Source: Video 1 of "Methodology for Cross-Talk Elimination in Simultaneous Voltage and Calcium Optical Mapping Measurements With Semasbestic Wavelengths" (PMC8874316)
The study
The authors develop a single-camera optical mapping method that records transmembrane voltage and intracellular calcium together, by switching between two excitation colours in alternate camera frames, and apply it to isolated hearts of several species and to cell monolayers.

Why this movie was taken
It applies the method to isolated, perfused rabbit heart paced at fast rates. Top row (Vm): voltage dye JPW-6003. Bottom row (Ca): calcium dye Rhod-2. The six columns are separate recordings at pacing cycle lengths of 200, 180, 170, 160, 150 and 146 ms. Each panel shows two consecutive beats. Recordings under 200 ms were interpolated in time so that every column lasts equally long; the printed clock (1 to 398 ms) therefore fits real time only for the 200 ms column. Colour shows signal level, apparently blue low to red high; no colour bar or scale bar is given.

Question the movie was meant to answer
How do the voltage and calcium signals spread and recover across the heart surface, and how do they compare between the two signals, the two beats and the pacing cycle lengths?

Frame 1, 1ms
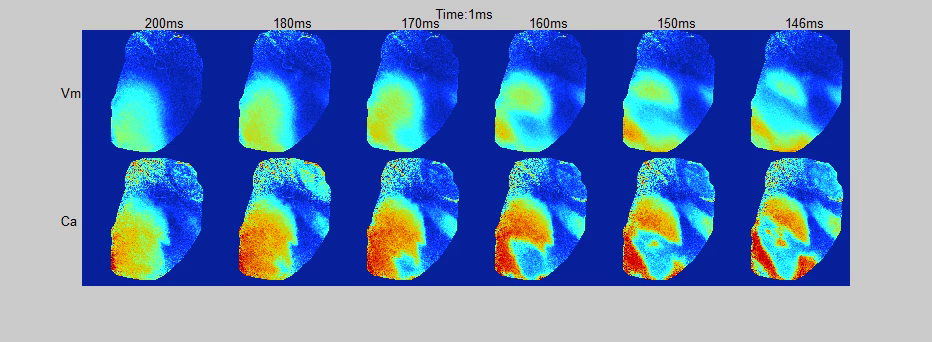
The rabbit ventricle works as a sheet of myocytes electrically coupled through gap junctions, so each paced stimulus spreads from cell to cell as an action potential. In each cell, depolarization opens L-type calcium channels, and the entering calcium triggers ryanodine receptors to release more from the sarcoplasmic reticulum. Potassium currents then repolarize the membrane while SERCA and sodium-calcium exchange clear the calcium. JPW-6003 follows the voltage and Rhod-2 the calcium. Shortening the cycle from 200 to 146 ms tests whether both can recover before the next beat.

The heart is probably caught late in a previous beat. At 200 ms, one flank toward the presumed apex still has intermediate voltage while the opposite flank is near rest, so the first region either fired later or repolarizes more slowly. Calcium is relatively higher in the same territory, consistent with a transient that outlasts the action potential. At 180 and 170 ms this residue is stronger. From 160 ms down it breaks into high patches separated by recovered bands, in both signals and more sharply in calcium. Neighbouring cells at different stages of recovery suggest spatially discordant alternans, but only comparing the two beats can test that. Calcium near the presumed base is too noisy to interpret.

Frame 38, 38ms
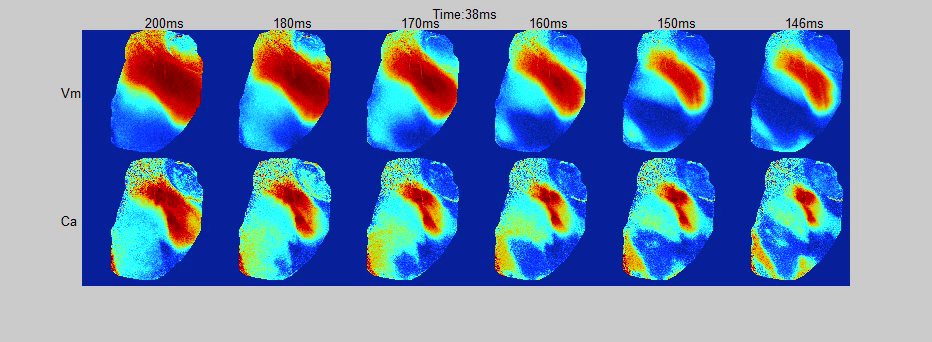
A paced action potential now spreads from a small recovered site on the basal half of the ventricle. Voltage rises there by 7 ms at every cycle length and grows into an oblique ellipse, which fits faster gap-junction conduction along the fibres than across them. Rhod-2 lights the same site later, by about 10 ms at 200 ms, 13 ms at most intermediate rates and 17 ms at 146 ms on the clock, and over a smaller area, as expected when depolarization triggers calcium release.

The wave covers less tissue as pacing quickens. The time-stretched clock explains part of this, but at about 26 ms real time the 146 ms wave still covers roughly a quarter less than the 200 ms wave, probably because sodium channels have recovered less and conduction is slower.

Meanwhile the apical territory repolarizes ahead of the wave, with calcium lagging. Its distance from the origin makes late firing one possible cause of its earlier residue, but longer action potentials there would leave the same trace. At 150 and 146 ms patches persist, so the front approaches unevenly recovered cells.

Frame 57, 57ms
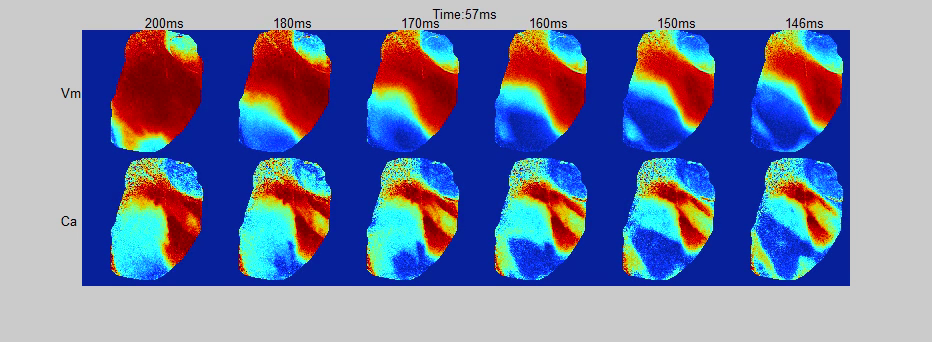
The action potential keeps spreading apically, but calcium release does not follow it everywhere. At 200 ms, voltage engulfs nearly the whole ventricle, leaving only the apical margin. Rhod-2 brightens along the flank nearest the origin, yet its border with the opposite, late-firing territory barely moves, even where cells depolarized about 20 ms ago. The short lag seen at the pacing site cannot explain this, so my earlier attribution of the smaller calcium area to delay was incomplete. Those myocytes probably release little calcium on this beat, because their ryanodine receptors or sarcoplasmic reticulum stores have not recovered. Regional calcium alternans would fit; the next beat should then reverse the pattern. A slow calcium rise remains possible.

Conduction slowing now holds after correcting for the clock: the 180 ms wave at about 51 ms real time leaves much of the apical half unexcited, unlike the 200 ms wave. At 180 ms and below, calcium rises in two limbs with a weaker wedge between them, despite uniformly high voltage there; at 200 ms the same wedge is only slightly weaker. Apical calcium residues fade further.

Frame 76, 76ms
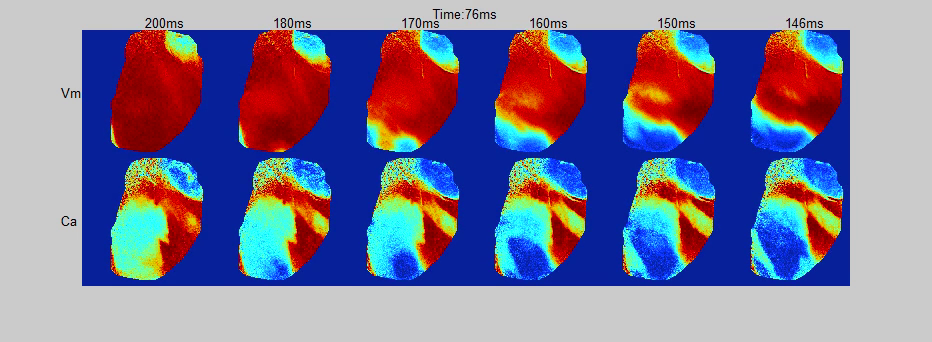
The action potential completes its capture of the ventricle at 200 ms and nearly does at 180 ms, but calcium release still stops at the same border. At 200 ms the opposite territory gains only a little Rhod-2 signal, mainly toward the apex, although some of its cells depolarized about 40 ms ago. That weakens the slow-rise explanation and favours small release on this beat; at all cycle lengths, strong release extends apically mainly along the flank nearest the origin.

At 150 ms, about 57 ms real time, the apex is still unexcited, unlike the 200 ms heart at that age. At 160 ms and below, the front passes a mid-ventricular patch that reaches only lower voltage, while cells beyond it depolarize more fully. Probably those cells had recovered fewer sodium channels, though activation at different depths could also blunt the optical signal. Slowing is not strictly graded: this patch fills sooner at 146 than at 150 ms.

The weak wedge between the calcium limbs broadens and dims while voltage stays high, suggesting a smaller, earlier-declining transient there.

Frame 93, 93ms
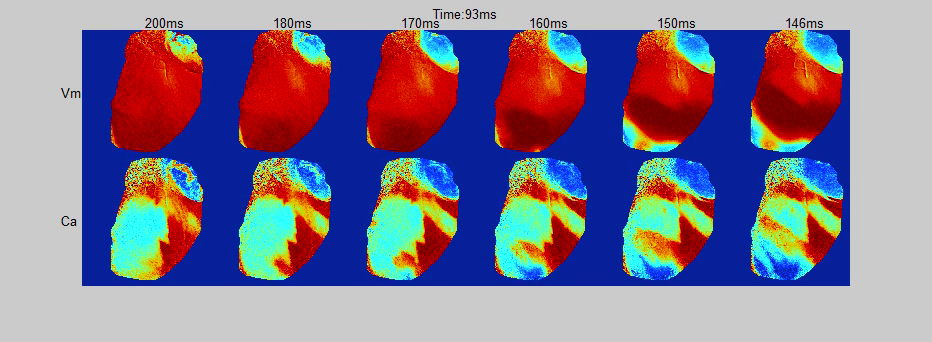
At the faster rates, some far-side myocytes that had been calcium-poor now release strongly, as an island beyond tissue that stays weak. Rhod-2 rises near the apex at 170 ms, in larger patches closer to the origin at 160 and 150 ms, and in an oblique mid-ventricular band at 146 ms. These cells lie largely within the most strongly depolarized tissue. At 160 to 146 ms they largely coincide with bands that were already low in calcium when the movie opened, so a small transient on the preceding beat probably let their stores and ryanodine receptors recover. The island's border lies nearer the origin at faster rates, as models predict when conduction slowing shapes spatially discordant alternans (PMC3877395), but the next beat must confirm alternation. At 200 ms most of the far territory stays weak.

The mid-ventricular voltage patch largely fills, so I should have called it a slow or delayed upstroke rather than a lasting low amplitude. Voltage capture is essentially complete at 160 ms, but the apex is still activating at 150 and 146 ms. From 170 ms down, voltage begins falling around the weak calcium wedge, suggesting shorter action potentials there.

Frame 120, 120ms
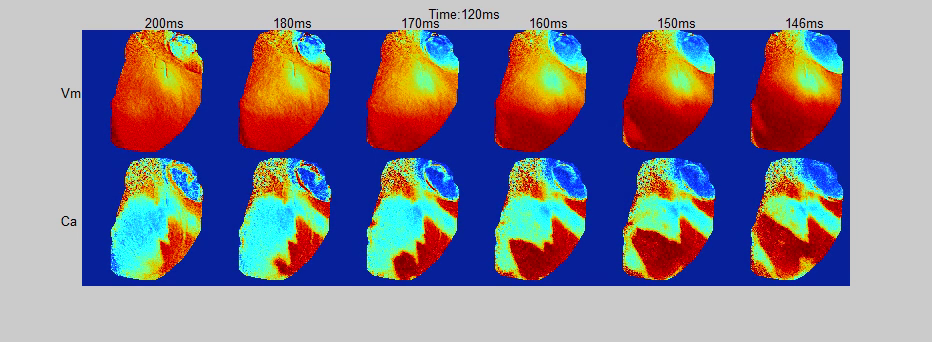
Repolarization now takes over the basal half, while release fills much of the apical half at fast pacing. At 150 and 146 ms the action potential completes apical capture, and Rhod-2 in the apical islands follows their upstroke by about 8 to 12 ms of real time. The calcium islands grow and fuse with the flank limb at 170 ms and below, leaving a sharp border with tissue that stays weak. That border holds although both sides are depolarized, so it separates large from small release rather than marking a front. A weak far-side strip at 150 and 146 ms could be a second such border, or simply late.

Voltage falls first around the weak calcium wedge. It is lower there at 146 ms (about 88 ms real time) than at 200 ms after 120 ms, so action potentials are probably shorter. High apical voltage overlaps strong calcium, but late activation also contributes. At 200 ms repolarization runs base to apex across the calcium border, so calcium amplitude alone does not set its order. The flank's calcium is already declining there.

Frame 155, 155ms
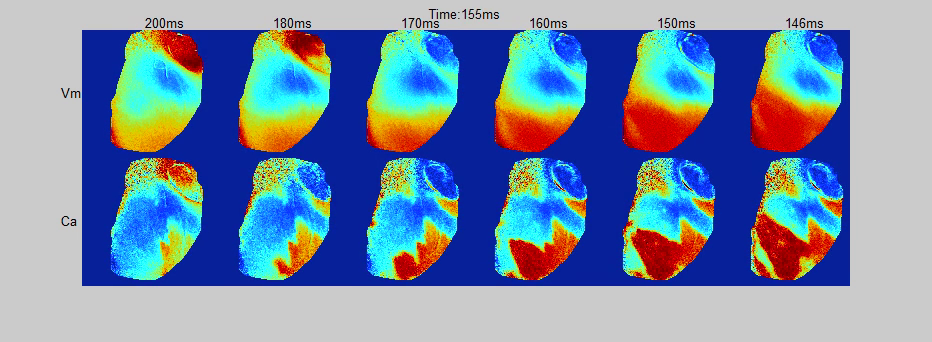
Ventricular repolarization moves apically, and at the two slowest rates a separate chamber, probably the atrium, now fires. Voltage rises in this basal structure from about 137 ms at 200 ms pacing and about 134 ms real time at 180 ms, with Rhod-2 following at 200 ms. The matching latency suggests retrograde conduction through the AV node, though an independent sinus beat is possible. The faster columns have not reached that real time, so their quiet atria do not yet show block.

In the ventricle, the weak-calcium wedge is nearly repolarized, while apical cells stay depolarized longest at 150 and 146 ms, steepening the voltage gradient between them. The flank's calcium declines, but the later-firing islands stay high. The weak far-side strip persists between strong-release regions after a further 25 ms of real time, so it is a second calcium border rather than late release. At 146 ms, voltage begins dipping slightly there, consistent with smaller transients shortening action potentials.

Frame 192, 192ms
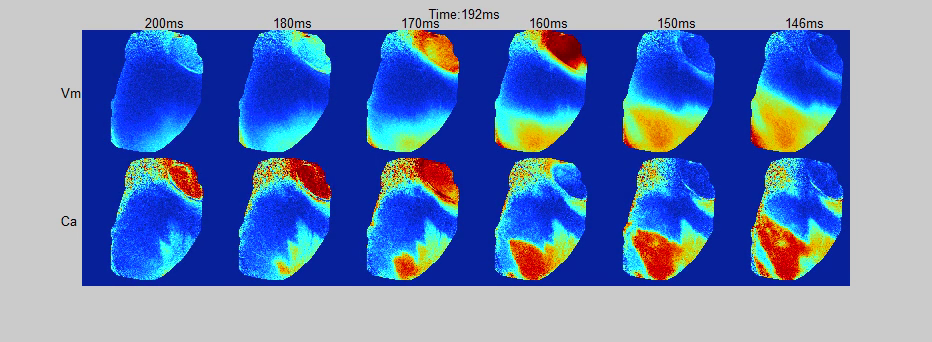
The atria are now responding to ventricular pacing with a nearly fixed delay. Atrial voltage rises at about 136 ms real time at 170 ms pacing and about 142 ms at 160 ms, close to the two slower rates. Such repeated timing makes an independent sinus beat less likely and supports retrograde AV conduction. The wave enters beside the ventricular base and crosses outward, with Rhod-2 following about 15 ms later. At 200 and 180 ms, atrial voltage largely recovers within about 50 ms, while calcium stays high. At 150 and 146 ms the atria remain quiet, but only 144 and 140 ms have elapsed, so block is still unproven.

The ventricle is almost repolarized at 200 ms, whereas at 150 and 146 ms the apical half remains depolarized over the strong-release islands, with the basal half near rest. The islands also retain high calcium as the flank's falls. With the next stimulus due shortly, these cells will probably have least time to recover, favouring weaker release there next beat.

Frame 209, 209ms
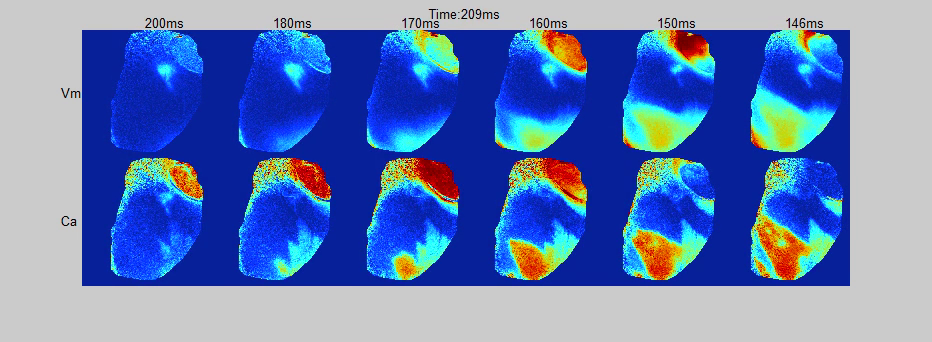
The second stimulus captures the basal pacing site at every cycle length, starting the beat that will test alternans. Voltage appears there at about 201–206 ms on the clock and begins to elongate obliquely, as before. By 209 ms Rhod-2 marks the same site clearly at 200 ms but barely or not at all at faster rates, so early release there is again probably delayed or weaker. The stretched clock explains some of this.

The atria now also fire in the last two columns, at roughly 149 ms real time at 150 ms pacing and 151 ms at 146 ms, so block did not occur on this beat. My "nearly fixed delay" needs correcting: the delay lengthens from about 136 ms to 150 ms as pacing quickens, which fits rate-dependent slowing in the AV node.

At 150 and 146 ms the new wave starts while the apical half remains depolarized and its strong-release islands still hold high calcium. At 200 ms, the ventricle has essentially repolarized.

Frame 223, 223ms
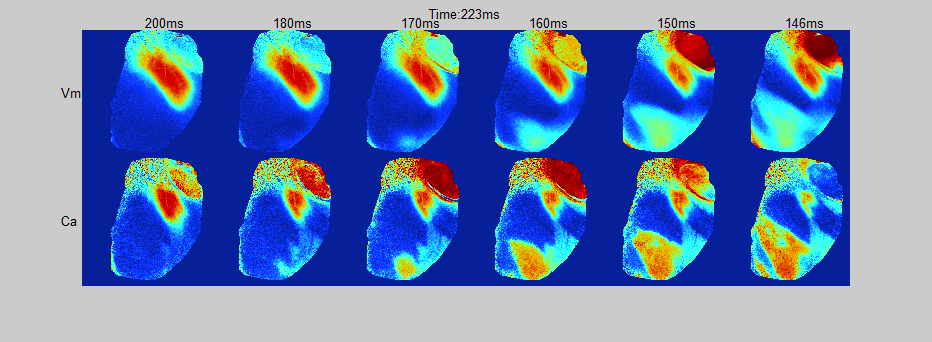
The second action potential is spreading from the pacing site, again fastest along one oblique axis, with calcium release close behind. At 200 ms, Rhod-2 is already strong across much of the depolarized ellipse, whereas at 150 and 146 ms it marks only a small patch near the origin. The stretched clock accounts for much of this, since 223 ms is only about 17 ms real time after the second stimulus at 146 ms, against 23 ms at 200 ms. The front has not yet crossed enough of last beat's calcium borders to show reversal, so alternans remains untested.

At 150 and 146 ms, apical voltage falls further, but the strong-release islands keep high calcium behind sharp borders. Membrane recovery therefore outpaces calcium removal by SERCA and sodium-calcium exchange, and the front approaches cells that may still have refractory release channels.

At 146 ms the atrial action potential completes its outward sweep. Atrial calcium is rising strongly at 150 ms but barely at 146 ms, consistent with the earlier coupling delay.

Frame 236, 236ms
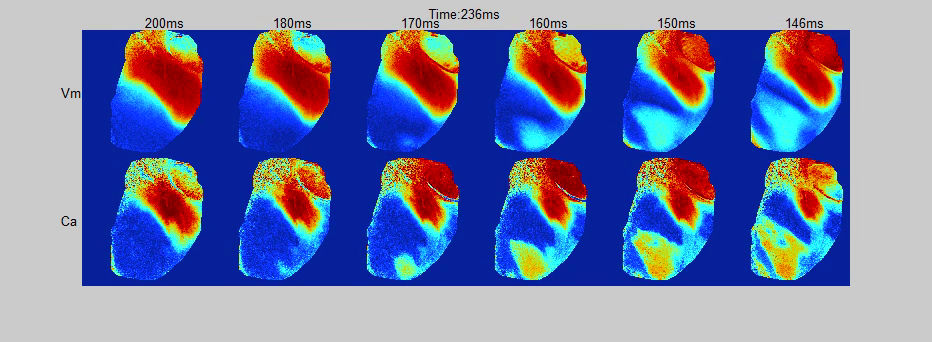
The second action potential now occupies most of the basal half at 200 and 180 ms, having reached the near flank first and then advanced broadside toward the apex, consistent with faster conduction along fibres. The 146 ms wave, about 26 ms real time after its stimulus, covers nearly the same area as the 200 ms wave at that age, unlike the first beat, when it covered about a quarter less. Conduction around the origin is therefore faster on this beat, probably because the short first action potentials there left sodium channels more time to recover.

At 200 ms, strong Rhod-2 signal now roughly fills the territory that was depolarized 13 ms ago. Ordinary coupling delay can therefore explain its smaller area so far, and alternans remains unproven.

Apically, voltage and calcium both decline at the faster rates, but the calcium islands stay clearly elevated at 160 to 146 ms. At 150 and 146 ms only a narrow band of resting tissue separates the front from cells still partly depolarized.

Atrial calcium now rises clearly at 146 ms, following its voltage, while it falls at 200 and 180 ms.

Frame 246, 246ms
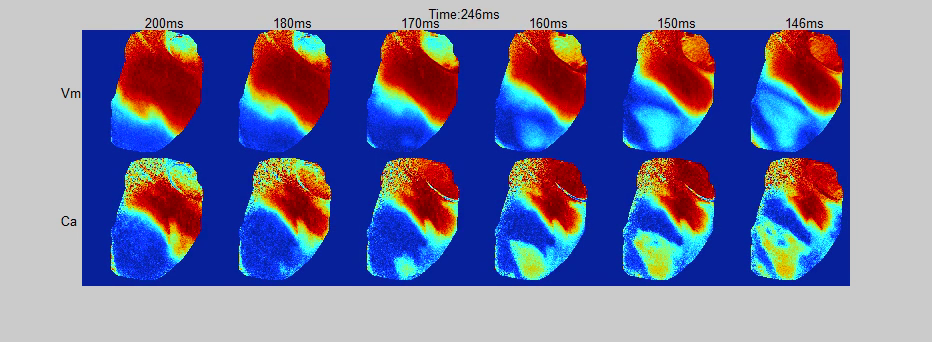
Calcium release beside the origin now reverses its first-beat pattern. At the faster rates the growing Rhod-2 signal again forms prongs around a notch, but the cells have exchanged roles. The outer near-flank wedge, weak on the first beat, is filling strongly, while the neighbouring streak that released strongly then now forms the notch. At 200 ms the wedge is at full signal and the streak reaches only about 60% of its first-beat peak, although its membrane is fully depolarized. At 146 ms both are still rising. Opposite changes a short distance apart suggest spatially discordant calcium alternans, though the streak may still be rising.

Across the far side at 200 ms, the calcium border advances little over 10 ms while the action potential crosses mid-ventricle; delay or small release could explain that. Voltage there rises through a broad, uneven zone at 200 and 180 ms, whereas the near-flank edge stays sharp. Probably excitation reaches different depths at different times, blurring the summed optical upstroke.

At 150 and 146 ms, the front closes on the apical residues, whose calcium continues to fall without disappearing. Atrial voltage falls at these rates while atrial calcium remains high, still rising at 146 ms.

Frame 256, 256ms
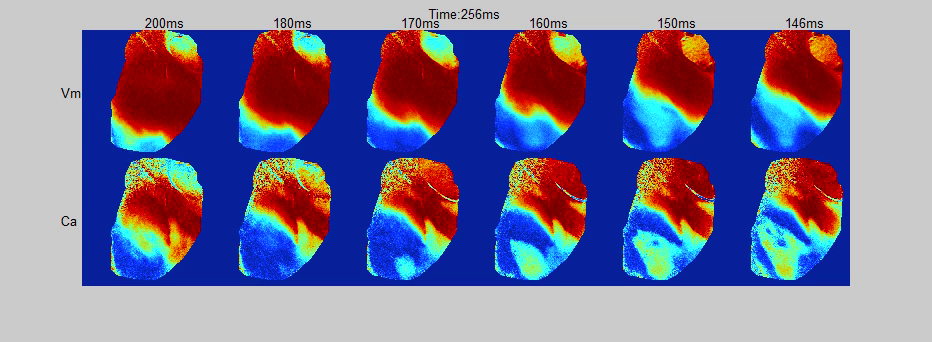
Release now begins inside the far-side territory at 200 ms pacing. Rhod-2 rises there from about 249 ms as a diffuse patch beyond the strong-release border, reaching intermediate levels by 256 ms. It appears within roughly 10 ms of the broad voltage upstroke, so ordinary coupling delay explains part of the apparent stall at that border. The first beat gave only slight release there even at 76 ms, so this beat's transient is already larger. The near-flank streak meanwhile remains intermediate where the first beat released strongly, and the outer wedge beside it now releases strongly even at 150 and 146 ms. The exchange seen near the origin therefore strengthens and may extend to the far side, which has not yet peaked. At 180 ms the far side is only starting to brighten.

At 200 ms the action potential leaves only the apical margin. At 150 and 146 ms, the resting band ahead of the front fills to intermediate voltage, joining the front to incompletely repolarized cells; electrotonic current or deeper excitation probably contributes. Calcium continues falling in the apical islands, so they have not yet released again. The weak notch persists at faster rates.

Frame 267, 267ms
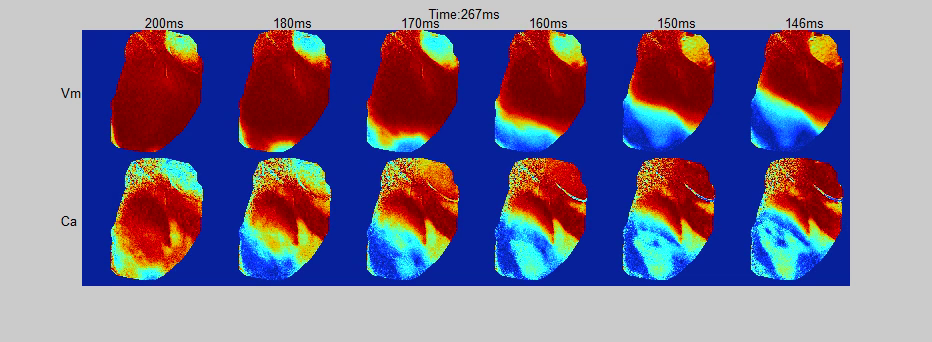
At 200 ms pacing the far-side myocytes now release strongly. Rhod-2 climbs across most of their territory within about 10 ms and reaches the apical half, while the action potential completes its capture apart from a sliver of far margin. On the first beat this territory stayed mostly weak even at 93 ms, so its transient now clearly alternates. The near flank stays intermediate, with a weaker streak persisting where cells depolarized more than 20 ms ago. Delay cannot easily explain that streak, so opposite alternation in the two regions, spatially discordant alternans, is now likely. Stronger stores or recovered ryanodine receptors after the small beat are probable causes.

At 180 ms the far side is following the same course later. At 150 and 146 ms, about 50 ms real time after the stimulus, the front still leaves much of the apical half unexcited. Calcium there keeps falling, so reversal remains untested in those islands.

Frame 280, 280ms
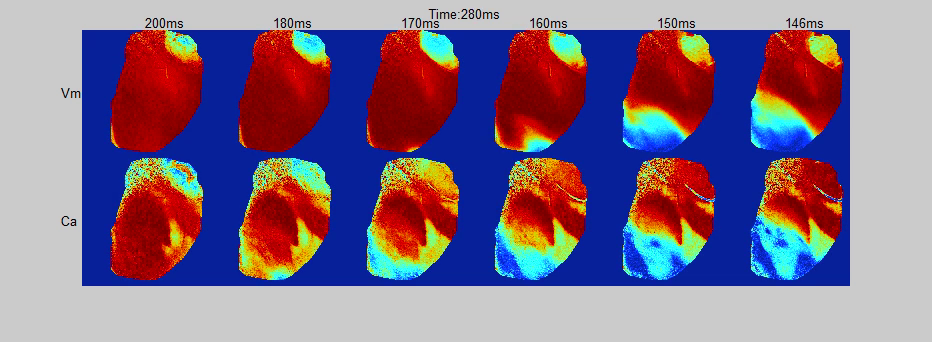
Reversed calcium release now extends to 180 ms pacing and is emerging at 170 ms. At 200 ms the far-side transient keeps growing until almost the whole territory is high. At 180 ms it becomes strong, and at 170 ms it rises well past the border left by voltage. Meanwhile the near flank, which released strongly on the first beat, keeps a weak streak at all three rates despite sustained depolarization, strengthening the case for spatially discordant alternans. Voltage also starts a slight decline in a basal band running toward that streak, clearest at 170 ms; smaller transients may be shortening action potentials there, though early activation also contributes.

At 160 ms the front advances down both flanks, leaving an apical notch unexcited. At 150 and 146 ms it advances only slowly, probably through incompletely recovered sodium channels, while voltage ahead rises gradually. Apical calcium there continues to clear, so those former islands still await their test.

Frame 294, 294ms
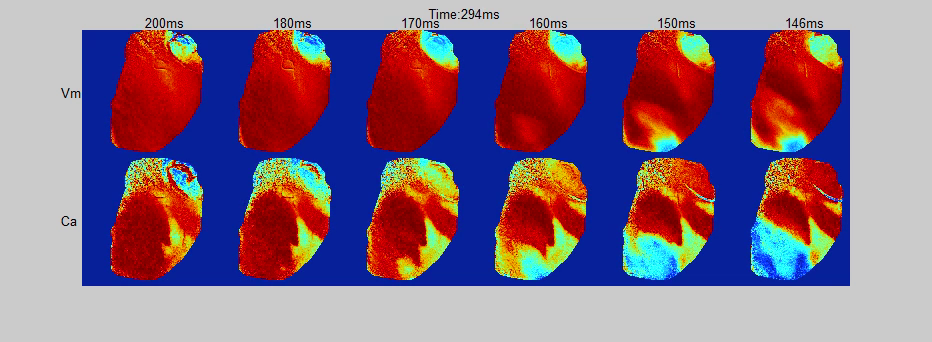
The action potential takes most of the apical half at 150 and 146 ms, covering in about 10 ms of real time tissue it had barely entered before. It runs down the far flank and curls toward the apex, while a patch within the former strong-release islands rises more gradually and an apical pocket stays unexcited. This patch lies closer to the apex than the slow patch of the first beat, and its own upstroke was brisk then, now being about a third slower. The slowness therefore belongs to this beat rather than to a fixed spot, probably because these myocytes had not fully repolarized and had recovered fewer sodium channels.

Rhod-2 stays low across the former strong-release islands at 150 and 146 ms. Many of these cells depolarized only milliseconds ago, so coupling delay could still explain that. At 160 ms, capture completes and the far side brightens to intermediate calcium beyond the strong-release border, with the apex weaker.

At 170 ms, the far territory is now strong except for an apical patch, near where an island released strongly on the first beat. This hints at reversal there too, completing a discordant pattern, but that patch may still be rising.

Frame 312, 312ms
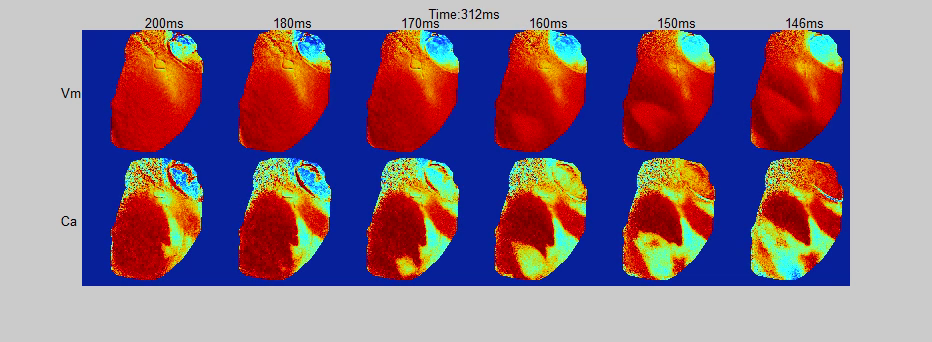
The action potential finishes capturing the apex at 150 and 146 ms, by about 306 ms on the clock, and the calcium released behind it now largely reverses the first beat. At 160 ms the far flank climbs to strong Rhod-2 signal, while an apical patch that voltage had already captured stays intermediate behind a sharp border. At 170 ms the smaller apical patch also holds. It lies where an island released strongly before, so my suspicion that it was still rising looks less likely.

At 150 and 146 ms the former islands gain only modest calcium, while a strip along the far flank, near the weak strip of the first beat, brightens along with small apical spots. This supports spatially discordant alternans with more than one nodal line, though the latest-activated cells may still be rising.

Repolarization spreads through the basal band at every rate, toward the weak near-flank streak, which broadens at the slower rates as its calcium falls. The adjoining strong territory stays high. Atrial calcium declines at 150 ms.

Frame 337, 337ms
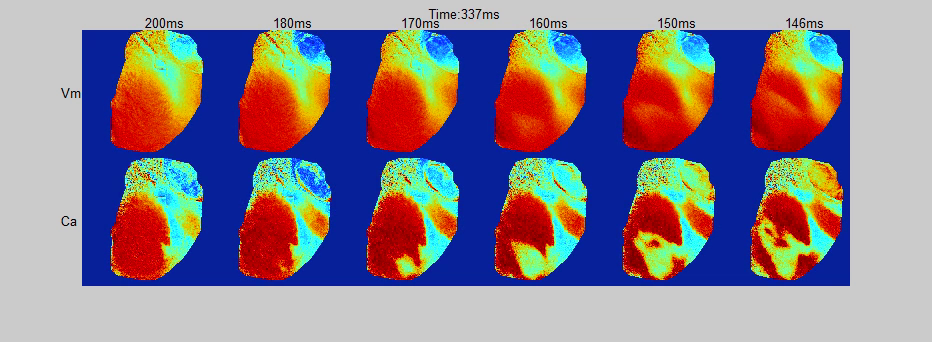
Calcium release in the last-activated cells now settles, so the remaining weak areas are small transients rather than late ones. At 150 and 146 ms, Rhod-2 rises strongly along the far flank, in the apical patch and in small mid-ventricular spots, most of it early in the interval. Between them, much of the former strong-release islands stays intermediate with sharpening borders, even after another 18 ms or so of real time. The apical weak patches also hold at 170 and 160 ms, with a faint one at 180 ms. This supports discordant alternans, with more nodal lines at faster rates.

Repolarization spreads from the basal band into the weak near-flank streak at every rate. At 160 ms and below, voltage also dips mid-ventricle, roughly over weak calcium, while surrounding tissue stays high. Smaller transients probably shorten action potentials there, perhaps through less inward exchanger current, but the same patch also had a slow upstroke, so poor sodium-channel recovery or mixed depths could contribute. Atrial calcium is declining even at 146 ms.

